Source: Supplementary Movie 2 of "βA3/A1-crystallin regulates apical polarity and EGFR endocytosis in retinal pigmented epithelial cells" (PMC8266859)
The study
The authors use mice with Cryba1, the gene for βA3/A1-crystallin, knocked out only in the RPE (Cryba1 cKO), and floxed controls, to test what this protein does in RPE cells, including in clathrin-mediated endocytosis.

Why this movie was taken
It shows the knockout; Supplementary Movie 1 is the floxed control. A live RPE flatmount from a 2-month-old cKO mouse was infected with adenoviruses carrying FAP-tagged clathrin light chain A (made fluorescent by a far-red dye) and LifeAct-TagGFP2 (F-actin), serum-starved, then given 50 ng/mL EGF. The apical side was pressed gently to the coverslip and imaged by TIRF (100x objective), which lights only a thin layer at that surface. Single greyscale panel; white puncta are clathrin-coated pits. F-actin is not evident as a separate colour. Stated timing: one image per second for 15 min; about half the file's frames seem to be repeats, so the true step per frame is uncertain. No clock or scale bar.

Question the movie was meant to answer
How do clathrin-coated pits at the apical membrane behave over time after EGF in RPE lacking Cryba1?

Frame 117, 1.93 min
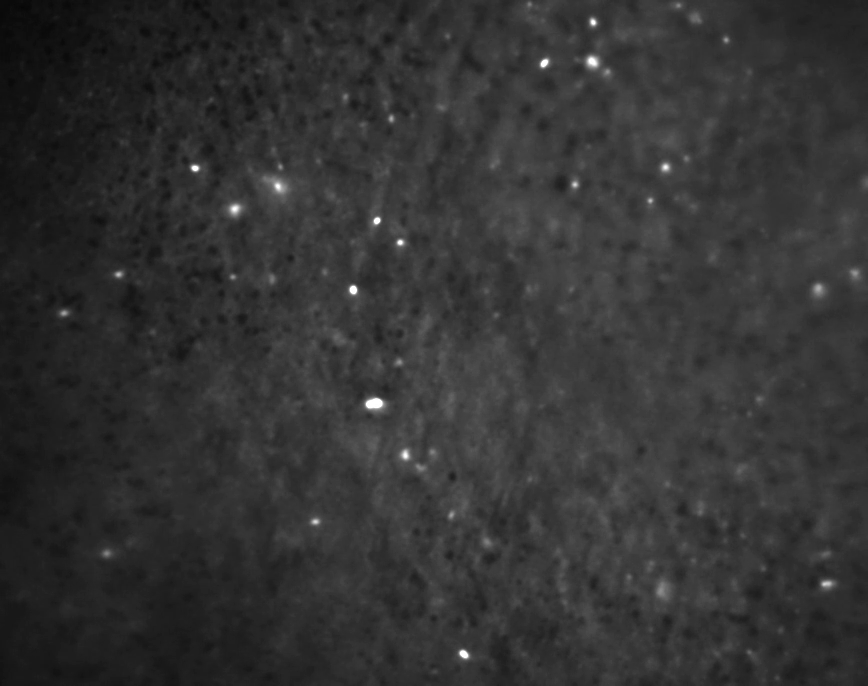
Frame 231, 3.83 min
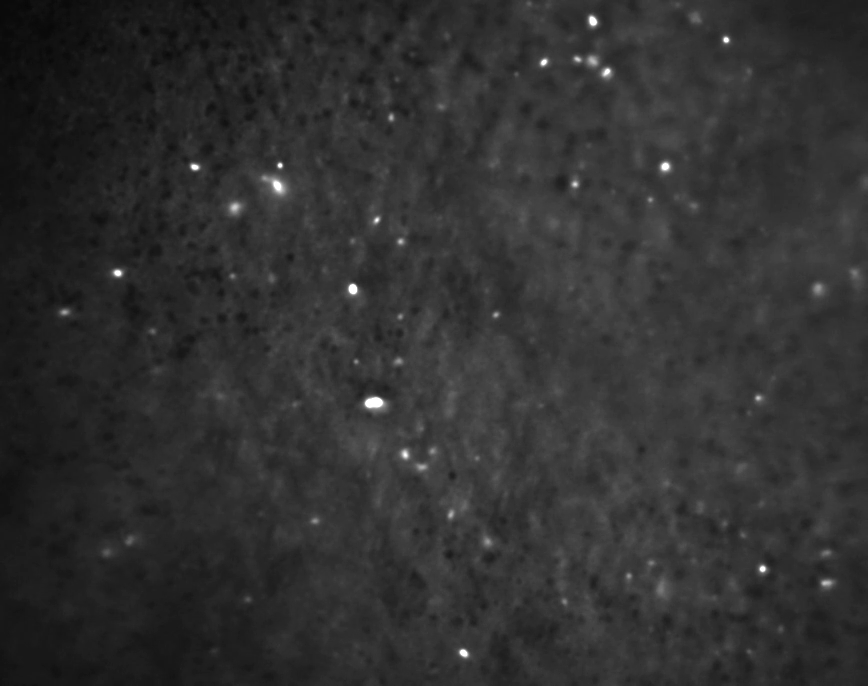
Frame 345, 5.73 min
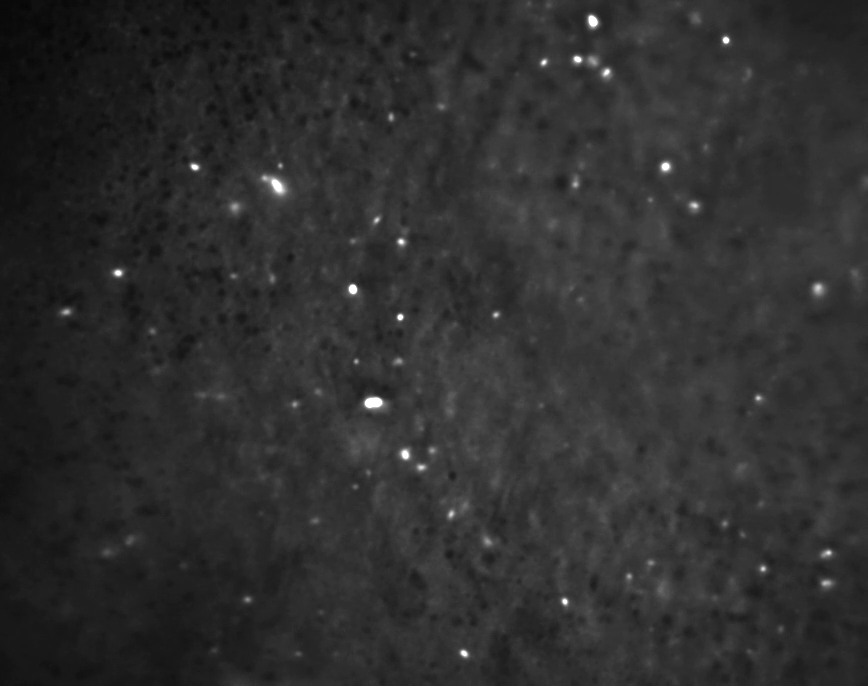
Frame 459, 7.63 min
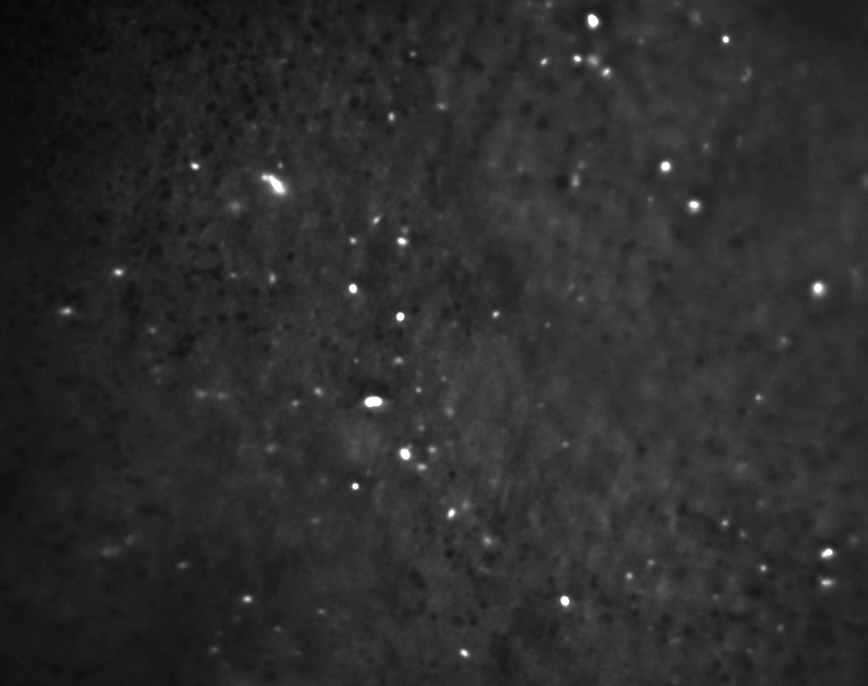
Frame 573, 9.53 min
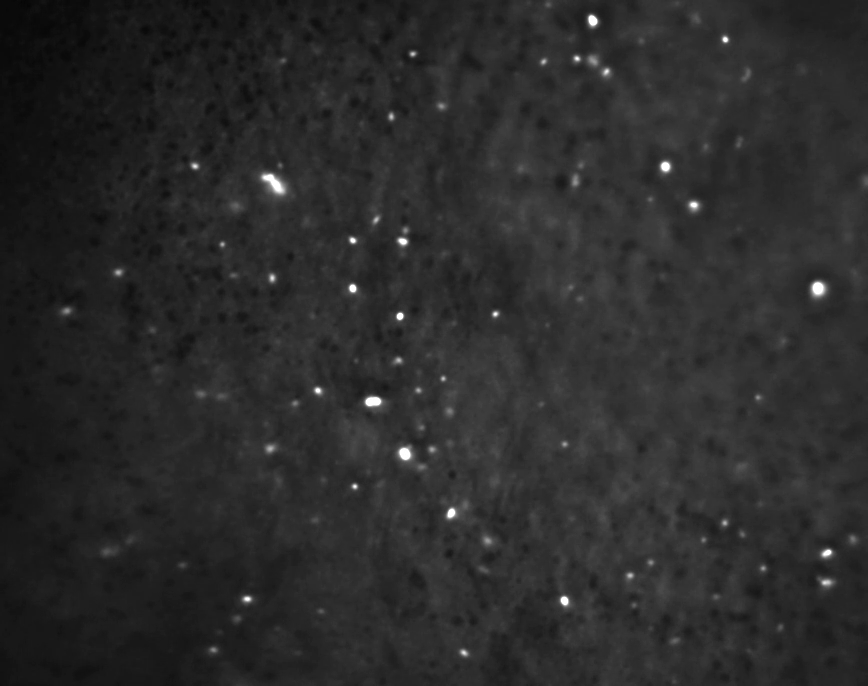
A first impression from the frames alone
Coats build over minutes, empty more slowly and show no abrupt terminal loss. Seen: sites in the central column brighten over one to several minutes, then dim over minutes, and many keep a remnant. No abrupt disappearance suggesting scission is visible outside the focus shifts. Known: a productive pit usually ends with rapid uncoating. My earlier notes found that nearly all assemblies keep most of their signal for two minutes, against about half in the floxed control late in the recording. Inference: a step after clathrin recruitment (constriction, scission or uncoating) may be slowed without βA3/A1-crystallin, or these are plaques that never release. The frame interval is uncertain and there is one movie per genotype.

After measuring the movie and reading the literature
Knockout clathrin spots grow slowly and linger
In the one knockout eye-tissue sample filmed, late-forming bright clathrin spots swell over minutes and then stay or fade slowly, whereas in the one control sample many spots flash on within seconds and most fade faster; neither movie shows whether vesicles pinch off.

What cannot be tested comes first: there is one 15-minute movie per genotype, no bleaching control and no scission or uncoating marker. The observation is real for this movie; its mechanism and its link to genotype are open.

Among 60 well-contrasted knockout sites that peaked during the recording, the 20-80% rise took a median 101 s, and 0 of 58 measurable rises were complete within 10 s. Two minutes after peak, 55 of 60 kept at least half their signal. None of 60 lost half within 4-6 s, although the detector recovered 60 of 60 artificial 60% drops. Neighbouring sites often moved oppositely, so focus alone is not the cause. More than half of the sites saturate, but the 26 unsaturated ones agree.

The floxed movie differs: at the same detection threshold 61 of 141 rises were within 10 s, and 52 of 163 sites kept half at two minutes. Yet it weakens the scission argument. There too 136 of 155 sites lack an abrupt loss, and 100 of 155 decay as a single exponential with a median constant of 57 s, close to the fading of puncta present at frame 1 (52 s knockout, 71 s control). Bleaching or loss of dye may therefore set much of the control lifetime. Falling more slowly than rising is also common in the control (106 of 133).

Some results run against persistence as a general knockout trait. The 255 puncta present at frame 1 fade faster in the knockout than the control's 429: 18% against 39% keep half at 120 s. In the 200-s two-colour movies my measurements show no extra clathrin retention and similar step-loss counts (62 of 234 knockout, 58 of 194 control).

I favour persistent, growing, plaque-like or stalled assemblies in a late-forming bright population (about 45%), with preparation or photophysics differences close behind (about 35%) and a specific scission or uncoating block less likely (about 15%).

The paper already reports lingering pits, longer durations and retained EGF, and speculates about fission; Fig. 5c shows a spot growing. Long-lived plaques and their freezing without actin are known, as are EGF-expanded lattices and delayed pit turnover after OCRL loss. What remains is a description of slow onset in one movie and a caution about the control. Several eyes, a bleaching control, and dynamin2 and auxilin imaging would decide.

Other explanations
(1) Genotype-independent difference between two flatmounts in contact, pressing, bleaching or dye supply; about 35%. For: one movie each; tau of the 100 well-fitted control decays (median 57 s, IQR 41-97) is close to fading of frame-1 puncta in both movies (52 and 71 s), so bleaching may set much of the control 'lifetime'; Movies 5-6 do not reproduce the contrast; focus jumps show mechanical instability. Against: neighbouring sites behave oppositely; Fig. 5d durations and the four biological repeats stated for Fig. 5b. No bleaching control exists to decide.
(2) Scission or uncoating specifically blocked (the authors' and first reader's inference); about 15%. For: FNBP1 co-localisation and EGF retention in the paper. Against: no scission marker; rise itself is slow, so the change is not only terminal; frame-1 puncta do clear.
(3) Non-pit material (aggregates, endosomes, docking vesicles); about 5%. For: spots larger than single pits. Against: immobile; no signal without dye by confocal (Supp. Fig. 3b).
(4) Focus creep alone: rejected.
The control is not textbook either: 57 of 134 sites jump on within 10 s and then decay; these may be vesicles or patches entering the TIRF layer (inference).

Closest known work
Nearest: PMC8266859 (source; passages and figures opened): same persistence and same fission inference. Left as new: only the slow rise/large growth versus sudden onset in this movie pair, and the caution about the control.
PMC2731173 (passages opened): plaques on adherent surfaces last 271+/-141 s, pits about 62 s, uncoating 6-10 s in both; under latrunculin A plaques freeze (>20 min). Same: long-lived larger coats. Differs: cultured cells, bottom surface, endings abrupt.
PMC4358339 (passages opened): OCRL loss raises long-lived AP2 puncta 16.6% to 35.4%, rescued. Same: delayed pit turnover with a phosphoinositide defect. Differs: gene, fibroblasts, rescue.
PMC8850434 (passages opened): 50 ng/mL EGF for 15 min expands flat clathrin lattices in HSC3 cells. Same: dose and time. Differs: EM of unroofed carcinoma cells, normal response.
PMC6823378 (passages opened): CLCa-myosin VI acts in pit fission at the apical surface of Caco-2 cysts. Differs: no RPE or Cryba1.
PMC4161027 (epsin loss stalls pits) and PMC13200699 (apical pits and microvilli): search results only, not opened.

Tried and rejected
Focus creep alone (opposite neighbours). Blind step detector (60 of 60 injected 60% steps found). Saturation as sole cause (26 unsaturated sites agree). Unequal detection thresholds (same threshold agrees). Spot-size mismatch. 'Falls slower than it rises' as a cKO-specific sign: rejected, 106 of 133 control sites do the same. Step counts in Movies 5-6 as support: not discriminating. Reading the 19 of 155 control step losses as scission: not justified, several look like flicker or drop-outs.

